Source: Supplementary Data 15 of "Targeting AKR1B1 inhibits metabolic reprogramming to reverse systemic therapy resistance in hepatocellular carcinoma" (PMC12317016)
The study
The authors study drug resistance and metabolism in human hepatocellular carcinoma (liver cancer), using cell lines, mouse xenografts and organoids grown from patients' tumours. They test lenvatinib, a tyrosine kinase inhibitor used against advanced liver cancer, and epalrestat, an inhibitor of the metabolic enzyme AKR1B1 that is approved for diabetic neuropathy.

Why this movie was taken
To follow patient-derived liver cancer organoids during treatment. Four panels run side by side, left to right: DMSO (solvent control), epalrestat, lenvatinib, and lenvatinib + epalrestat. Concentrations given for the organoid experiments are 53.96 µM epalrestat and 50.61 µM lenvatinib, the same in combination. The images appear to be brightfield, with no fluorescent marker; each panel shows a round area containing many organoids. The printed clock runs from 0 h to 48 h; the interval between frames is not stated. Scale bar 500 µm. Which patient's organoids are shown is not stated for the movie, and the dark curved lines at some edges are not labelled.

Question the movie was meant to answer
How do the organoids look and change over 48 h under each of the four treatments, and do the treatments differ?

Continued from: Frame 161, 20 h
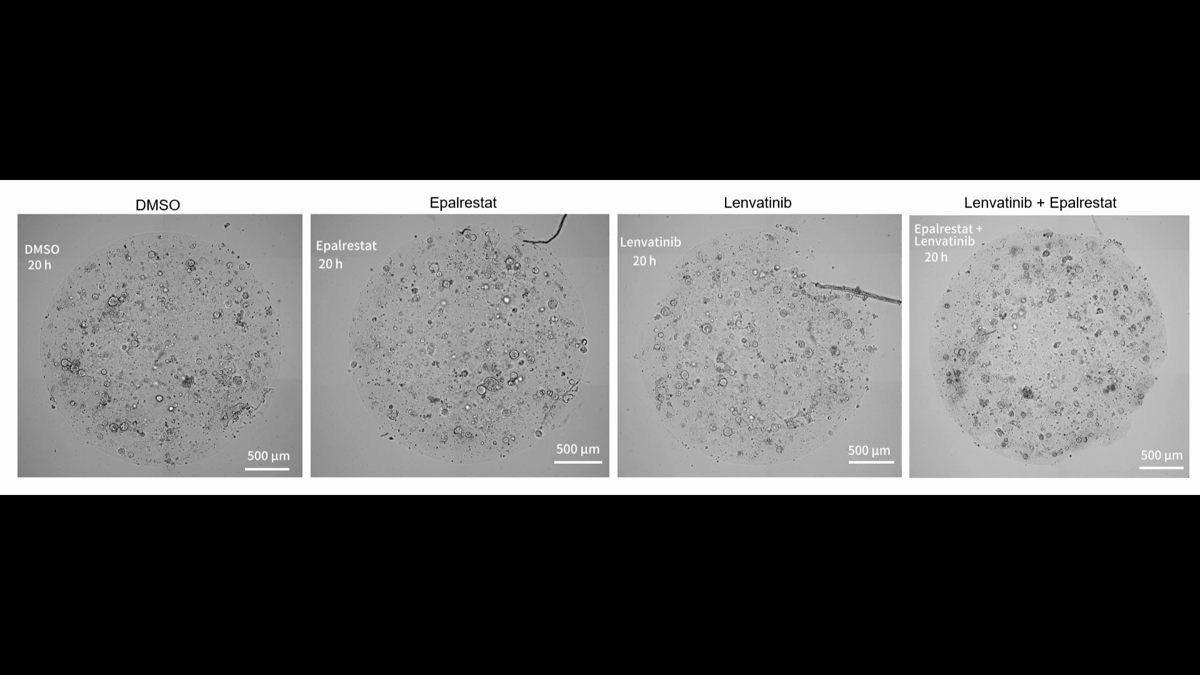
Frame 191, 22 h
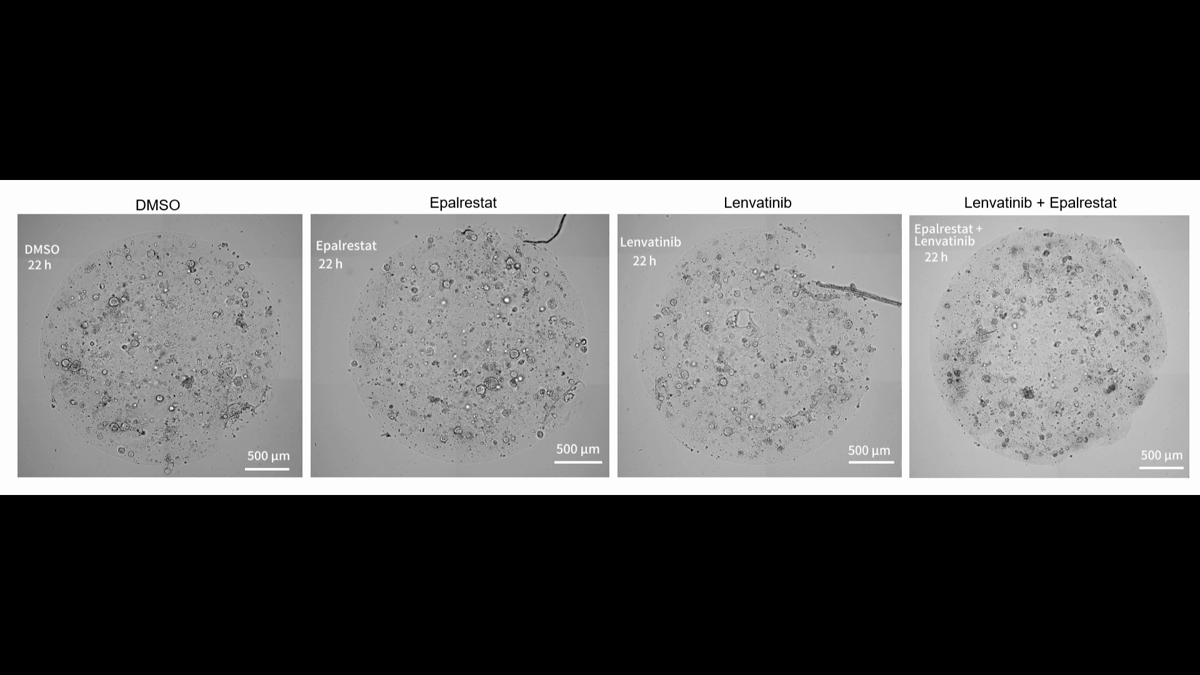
Under lenvatinib, the space beside the thin-walled organoid is now sharply framed. At 20 h it was a faint outline; at 22 h thin strands bound a clear, angular area roughly 120 by 180 µm, with the original organoid reduced to small clear compartments along one side. Cells or matrix at the corners are probably holding the strands under tension, since the inward-curving far edge fits pulling better than inflation. This is therefore not simply the same lumen refilling: it may be a gap in the gel framed by spreading tumour or residual stromal cells, or a second, torn cyst. Passive gel tearing is also possible.

In the combination culture, the large ring collapses further into a granular body, and a round organoid below it darkens sharply in this step. Only a few clear rings remain there, against many under DMSO and epalrestat. Lumen loss and condensation are the likeliest reading, though one culture per treatment and the gel's own darkening limit the comparison. The remnants stay in place, so their cells have not scattered.

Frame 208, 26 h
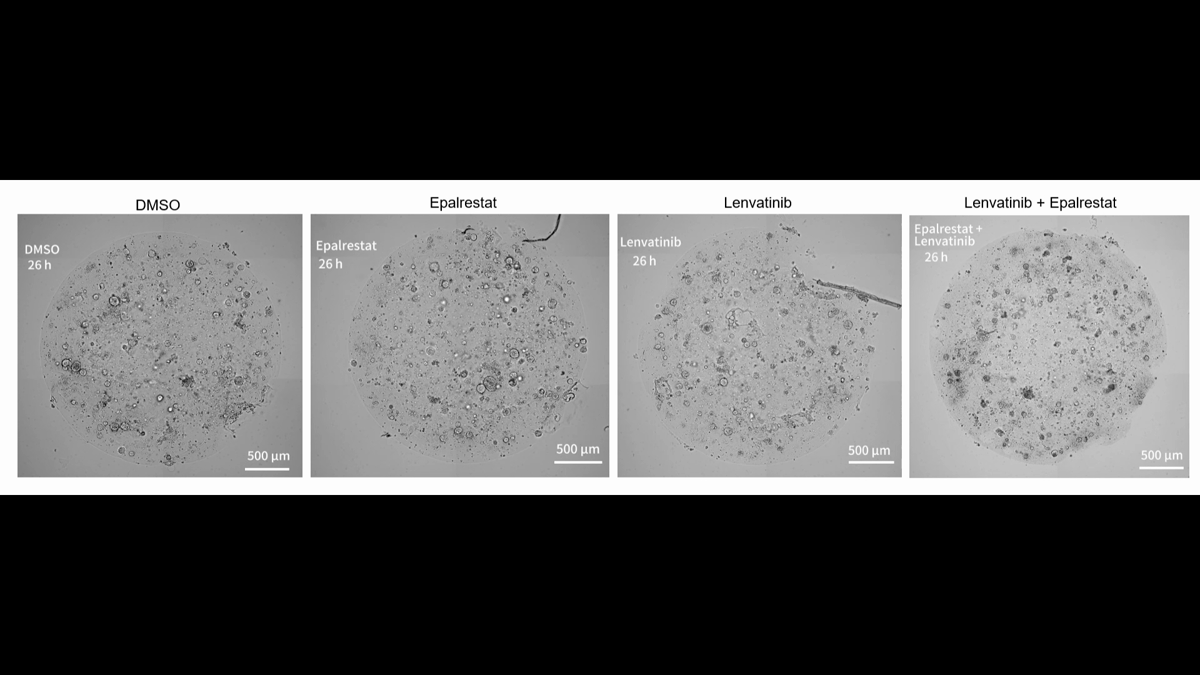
By 26 h the combination culture has lost nearly all its clear-centred rings, and its largest organoid is a compact granular mass around the old strand. DMSO and epalrestat keep theirs, and lenvatinib alone lies between. Condensation without scattering suggests that cells still adhere to one another, or that dead cells stay trapped in the gel. The dark spiky clump and the dense elongated mass near the gel margin also barely move or fragment.

Under lenvatinib, the framed angular space does not close. It widens from about 120 µm at 22 h to nearly 200 µm at 26 h, its upper edge bowing outward in an arch, while a thin straight strand still spans the lower edge. Small clear compartments line one side. The strands are probably being stretched between cell groups that pull apart or are carried by yielding gel. Fluid pressure might bow the arch, but the straight lower strand shows tension.

Nearby, one hollow organoid holds a dark core within a pale rim, as if its cells had drawn away from the surrounding wall or shed into the lumen.

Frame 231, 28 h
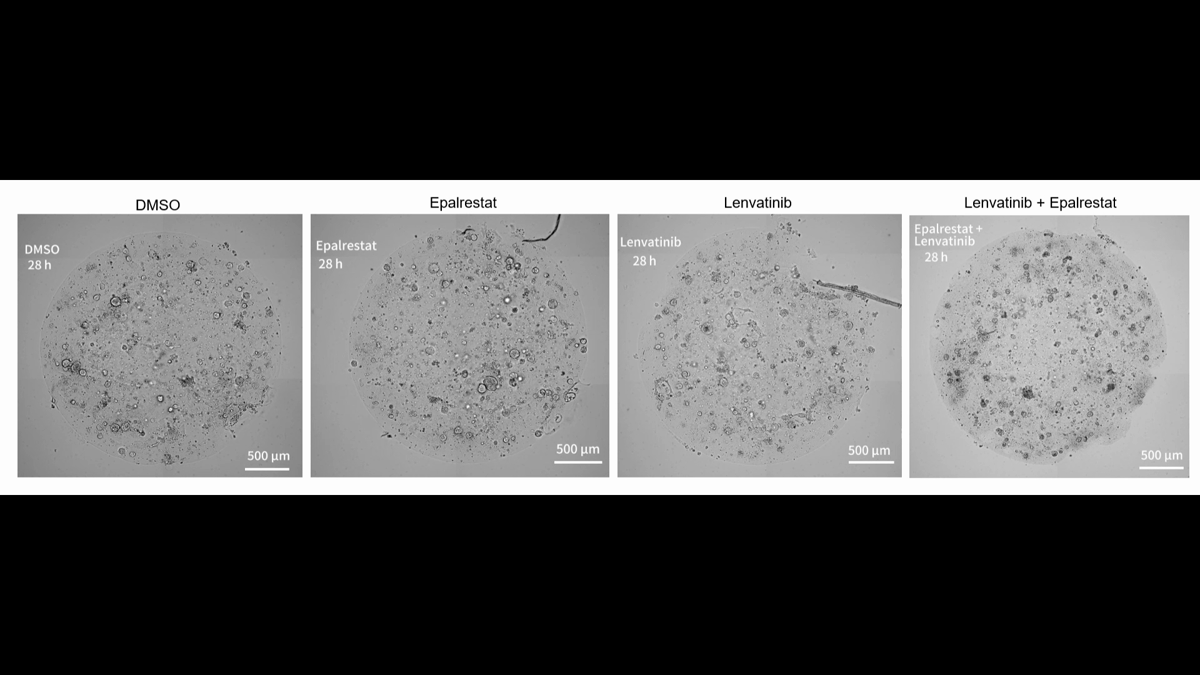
Under lenvatinib, the framed space loses its enclosure. At 26 h an arched upper edge bounded it; by 28 h the arch has gone, leaving a thin, nearly straight strand about 200 µm long above and a shorter one below, with cells gathered into separate clusters at either side. The edge has probably torn or detached, and the cells still anchored at each end pulled the remnants taut. Junction failure or cell death could weaken it, but so could contractile pulling or gel movement. The small clear compartments on one side persist, so part of the original epithelium probably still encloses fluid.

Most neighbouring organoids stay in place, although a ring-shaped one below looks less clear. In the combination culture, the former large ring darkens further around its strand, and the spiky clump keeps its bulk. Few clear rings remain there, while DMSO and epalrestat hold many. The tear is a local event, but the loss of clear lumens under both drugs is now widespread.

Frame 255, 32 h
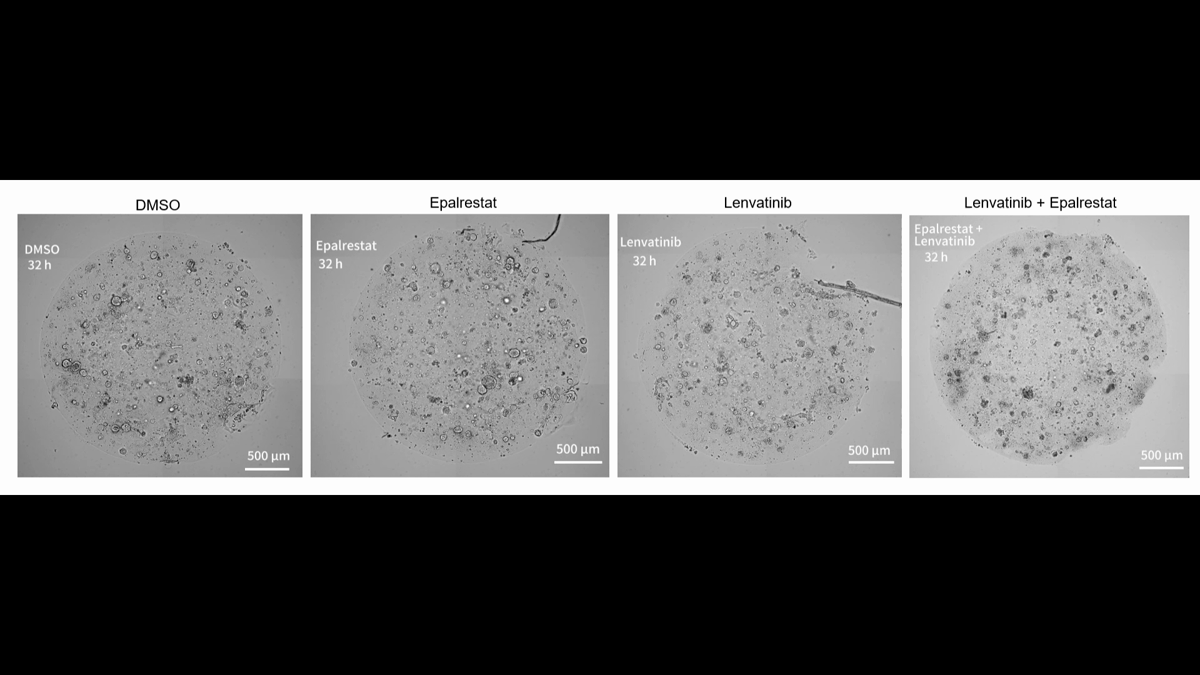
Lenvatinib alone now loses more of its hollow organoids. Between 30 and 32 h one that held a dark core within a clear rim becomes a mottled dark mass without the rim. Its cells have probably broken through or shrunk from their wall, or filled the space around the core. Fewer of the early rings here keep a rim than at 28 h, while DMSO and epalrestat hold most of theirs, though DMSO is also slightly lower.

The small clear compartments beside the torn space persist from 28 to 32 h, ringed by small rounded cells, so this remnant probably still seals some fluid. The strands that spanned the gap have broken into short pieces or thinned.

In the combination culture, the tumour cells stay bound together. The dark spiky clump keeps its place and bulk, while thin projections at its rim change slightly. Live cells could be extending and retracting protrusions, but loose strands or a focus shift could look the same. The surrounding compact organoids neither burst nor scatter. That argues against rapid lysis, though dead cells held by junctions and gel can also keep their outline.

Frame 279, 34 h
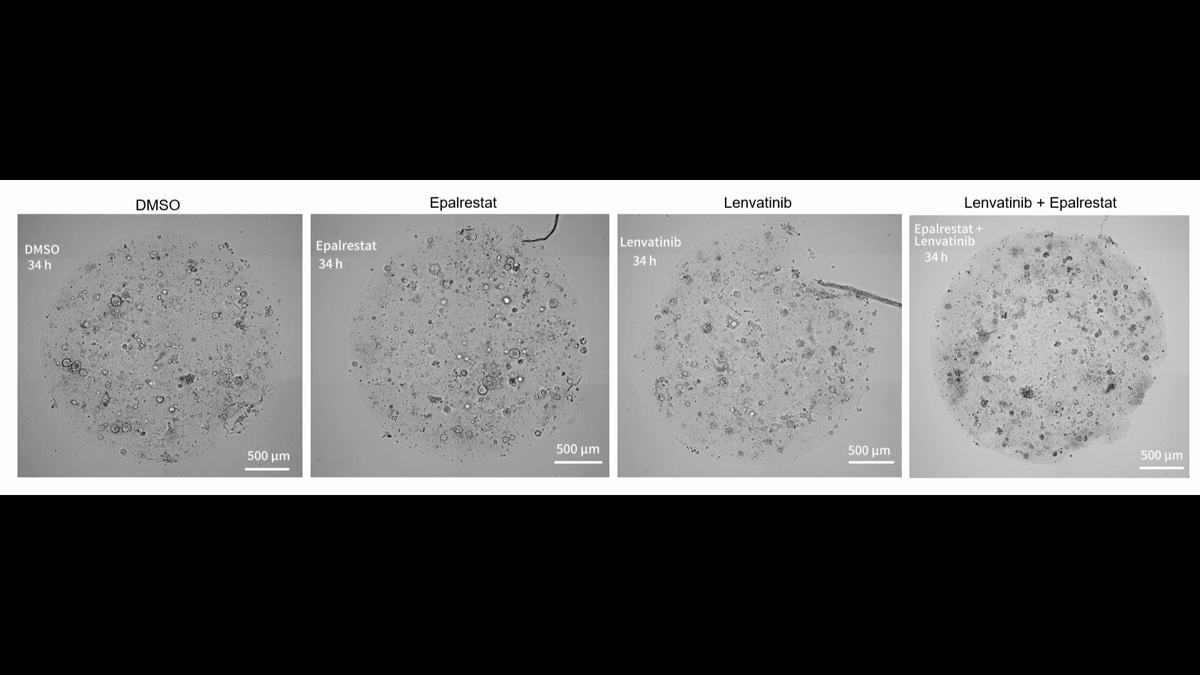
Under epalrestat, the tumour epithelium holds together through 34 h, with only small changes inside single organoids. The large organoid in the lower half of the culture keeps its round outline and stays pressed against its smaller, clear-centred neighbour, but its interior, mottled at 32 h, shows a more distinct curved inner contour by 34 h. Part of its wall may have folded inward, or cells may be piling up inside the lumen. A slight focus shift could reveal the same contour. The neighbour's clear centre suggests its wall still seals a lumen, which would require working junctions, although a dead cyst can also keep its shape for a while.

Around this pair, small organoids and irregular clumps barely move, so there is no sign of cells spreading out or of gel breakdown. DMSO also keeps many clear rings. The combination culture has few left and changes little over this step, so most of its lumen loss is already behind it. Lenvatinib alone keeps more than the combination but fewer than the two controls.

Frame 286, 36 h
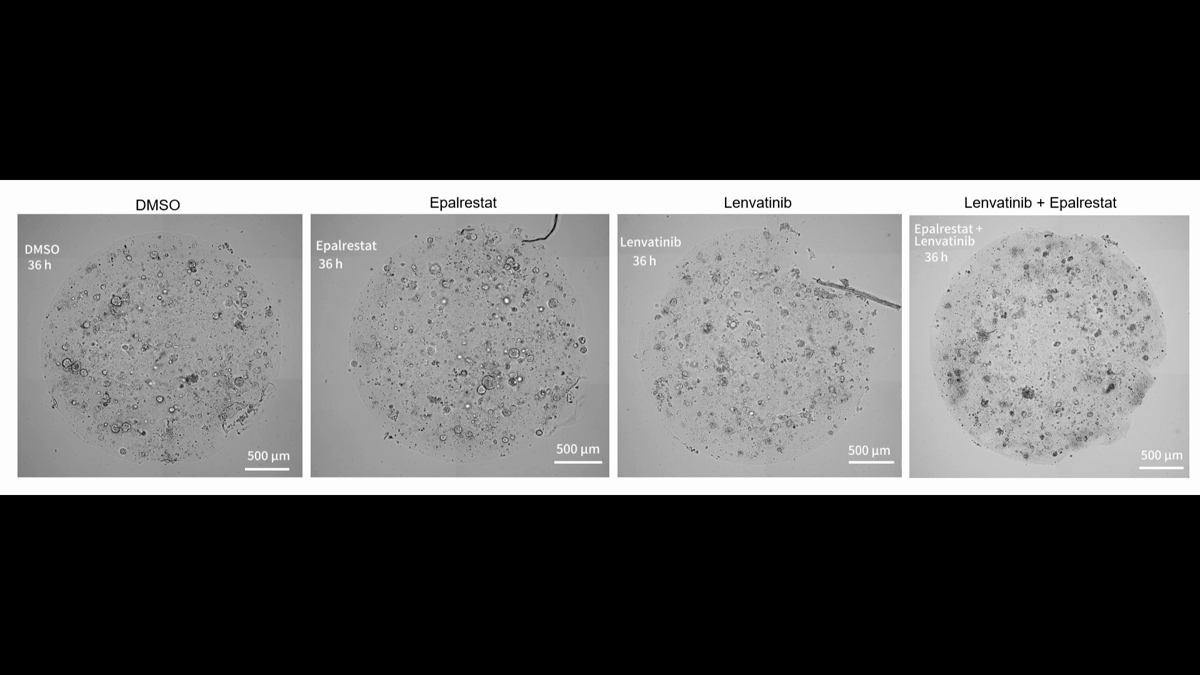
Between 34 and 36 h more of the rings that lenvatinib-treated cells had kept since the start lose their distinct form, about two fifths of them remaining against over half at 34 h. The change is small in any one organoid: centres dull, rims thicken and outlines grow rough. Failing fluid transport or leaking junctions would do this before cells separate. DMSO and epalrestat keep about two thirds or more.

In the combination culture, two groups rearrange. At the gel margin, a compact cell group opens into a looser, beaded chain as a pale filament beside it moves away. Its cells still hold together, so this looks more like mechanical dragging than loss of adhesion.

About 250 µm inside the margin, a dark arched body with a paler partner resolves into a rounder dark body and a separate smaller one. The cells may have rounded up after losing contacts, or the clump may simply have turned in softened gel. Its nearest neighbours do not move, which makes broad gel displacement less likely, but one clump cannot show killing.

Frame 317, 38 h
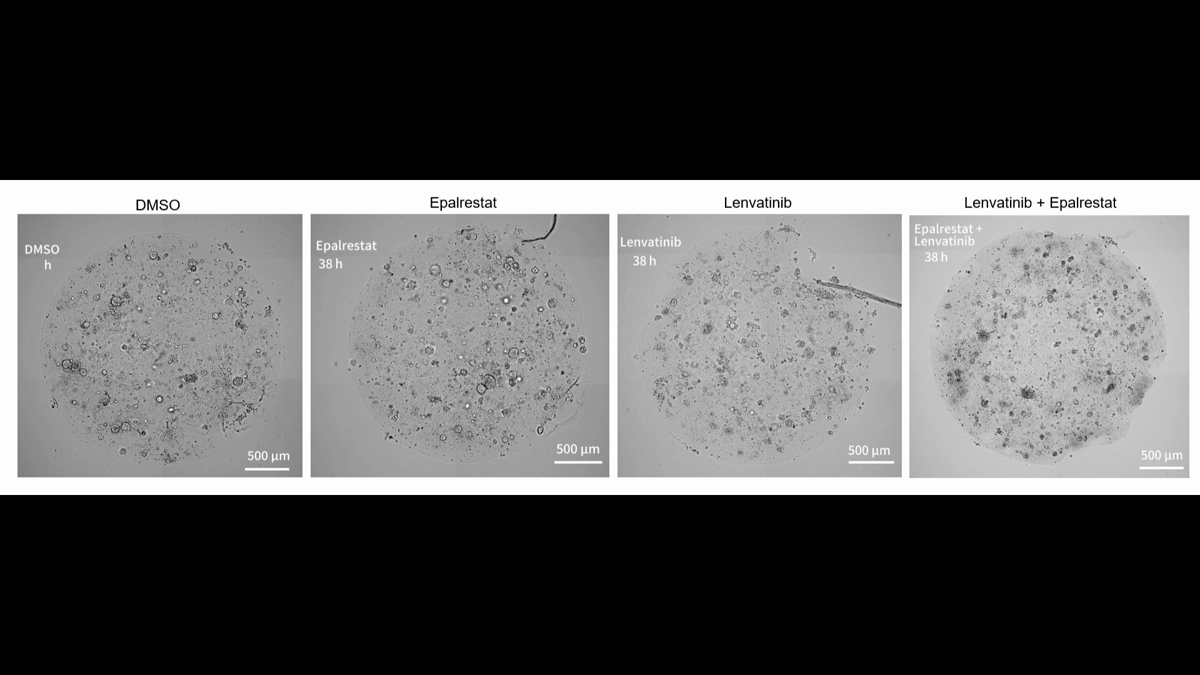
In the combination culture, one compact tumour-cell group loosens locally between 36 and 38 h. Deep in the gel, toward the fibre side, its dark body, already lobed at 32 h, shows more small bodies with bright gaps between them. Its cells have probably lost some contacts and rounded up, or are breaking into apoptotic fragments. Contraction, rotation of the clump or a focus shift could also separate the pieces. Nearby organoids keep their places, so broad gel movement is an unlikely cause. A dark clump under DMSO also loosened into rounded bodies between 24 and 32 h, so this kind of break-up does not by itself indicate drug injury.

Another pair of bodies shifts only slightly: the elongated body beside a clear-centred organoid tilts and thickens, while the organoid keeps its rim. The former large ring keeps darkening around its strand, so its cells are probably still packing together.

Ring-shaped organoids persist under DMSO and epalrestat and are few under the combination. This step does not show how much epalrestat adds.

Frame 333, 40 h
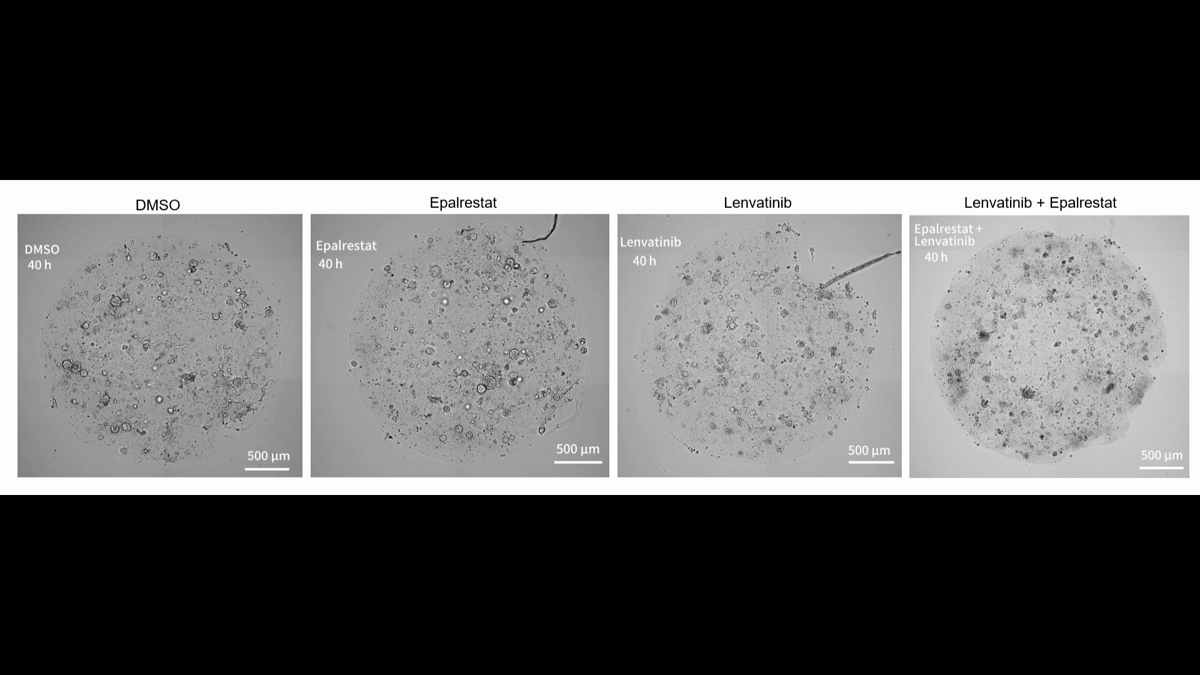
By 40 h the collapsed large organoid of the combination culture reaches a dense, dark mass under 100 µm across, down from about 130 µm when it was hollow. Its cells have probably packed together or died in place. The long strand reaching from it was there while the organoid was still a ring, so it is probably a fibre, not a protrusion, and says nothing about whether the cells live. The spiky clump lower in the gel changes little, and the small dark organoids toward the gel edge neither burst nor scatter.

The largest movement comes from the loose fibre in the lenvatinib culture, not from cells. As the fibre swings upward, a cell group beside its tip shows more clearly at the gel margin, while the neighbouring organoids and small rounded bodies keep their positions. They are probably still held by the matrix, so the swing has not visibly torn out the nearby organoids.

Ring-shaped organoids remain under DMSO and epalrestat. The loosening seen at 38 h has not visibly spread, although stopped growth or death without disintegration would be missed.

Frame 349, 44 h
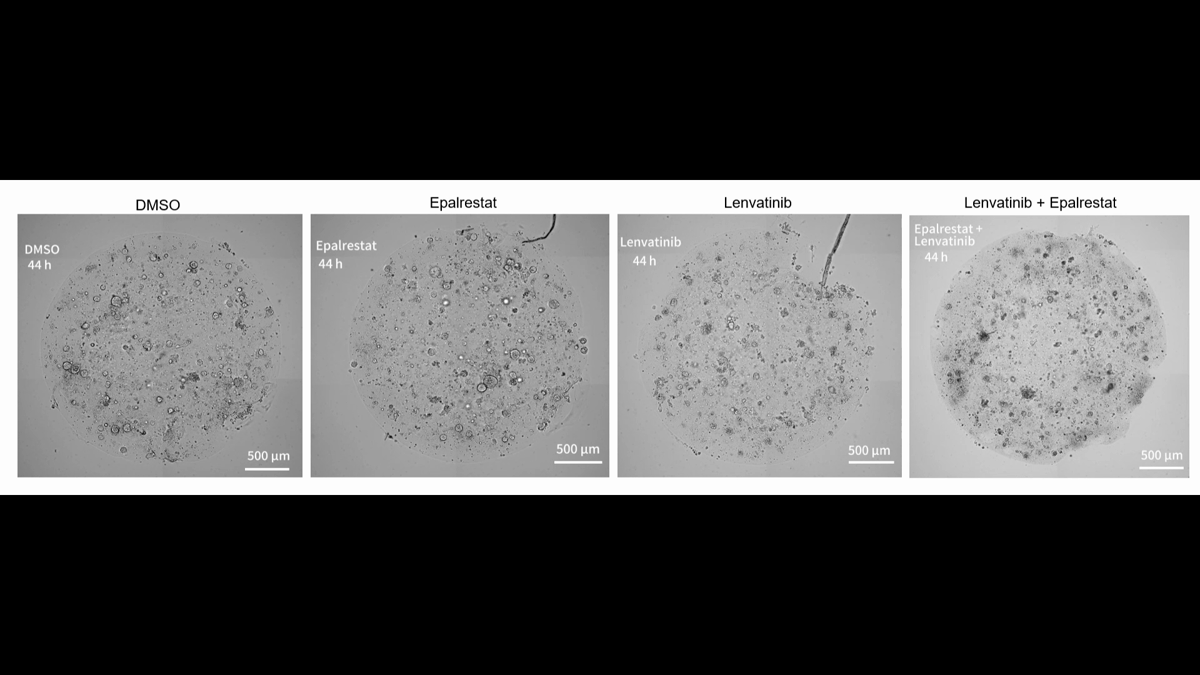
Under lenvatinib, one organoid inside the gel, on the side nearest the fibre, collapses. At 40 h it is a mottled oval with a rim and a few clear pockets; by 42 h it is a smaller, dark, irregular body, and it has not reopened by 44 h. Its wall has probably leaked and folded as the last fluid drained, through junction failure, loss of ion pumping or cell death. The fibre swings over the same step, but nearby organoids hardly move, so direct tearing is less likely; a focus shift remains possible. This fits the wider loss of rims here: about a third of the early ones remain distinct, against most under DMSO and epalrestat.

At the gel margin, the cell group beside the fibre tip changes from an upright tuft to a lower, spread cluster by 42 h and stays so at 44 h, as a loosely held group would if nudged.

In the combination culture, the collapsed large organoid, the spiky clump and the dark compact organoids persist without further break-up.

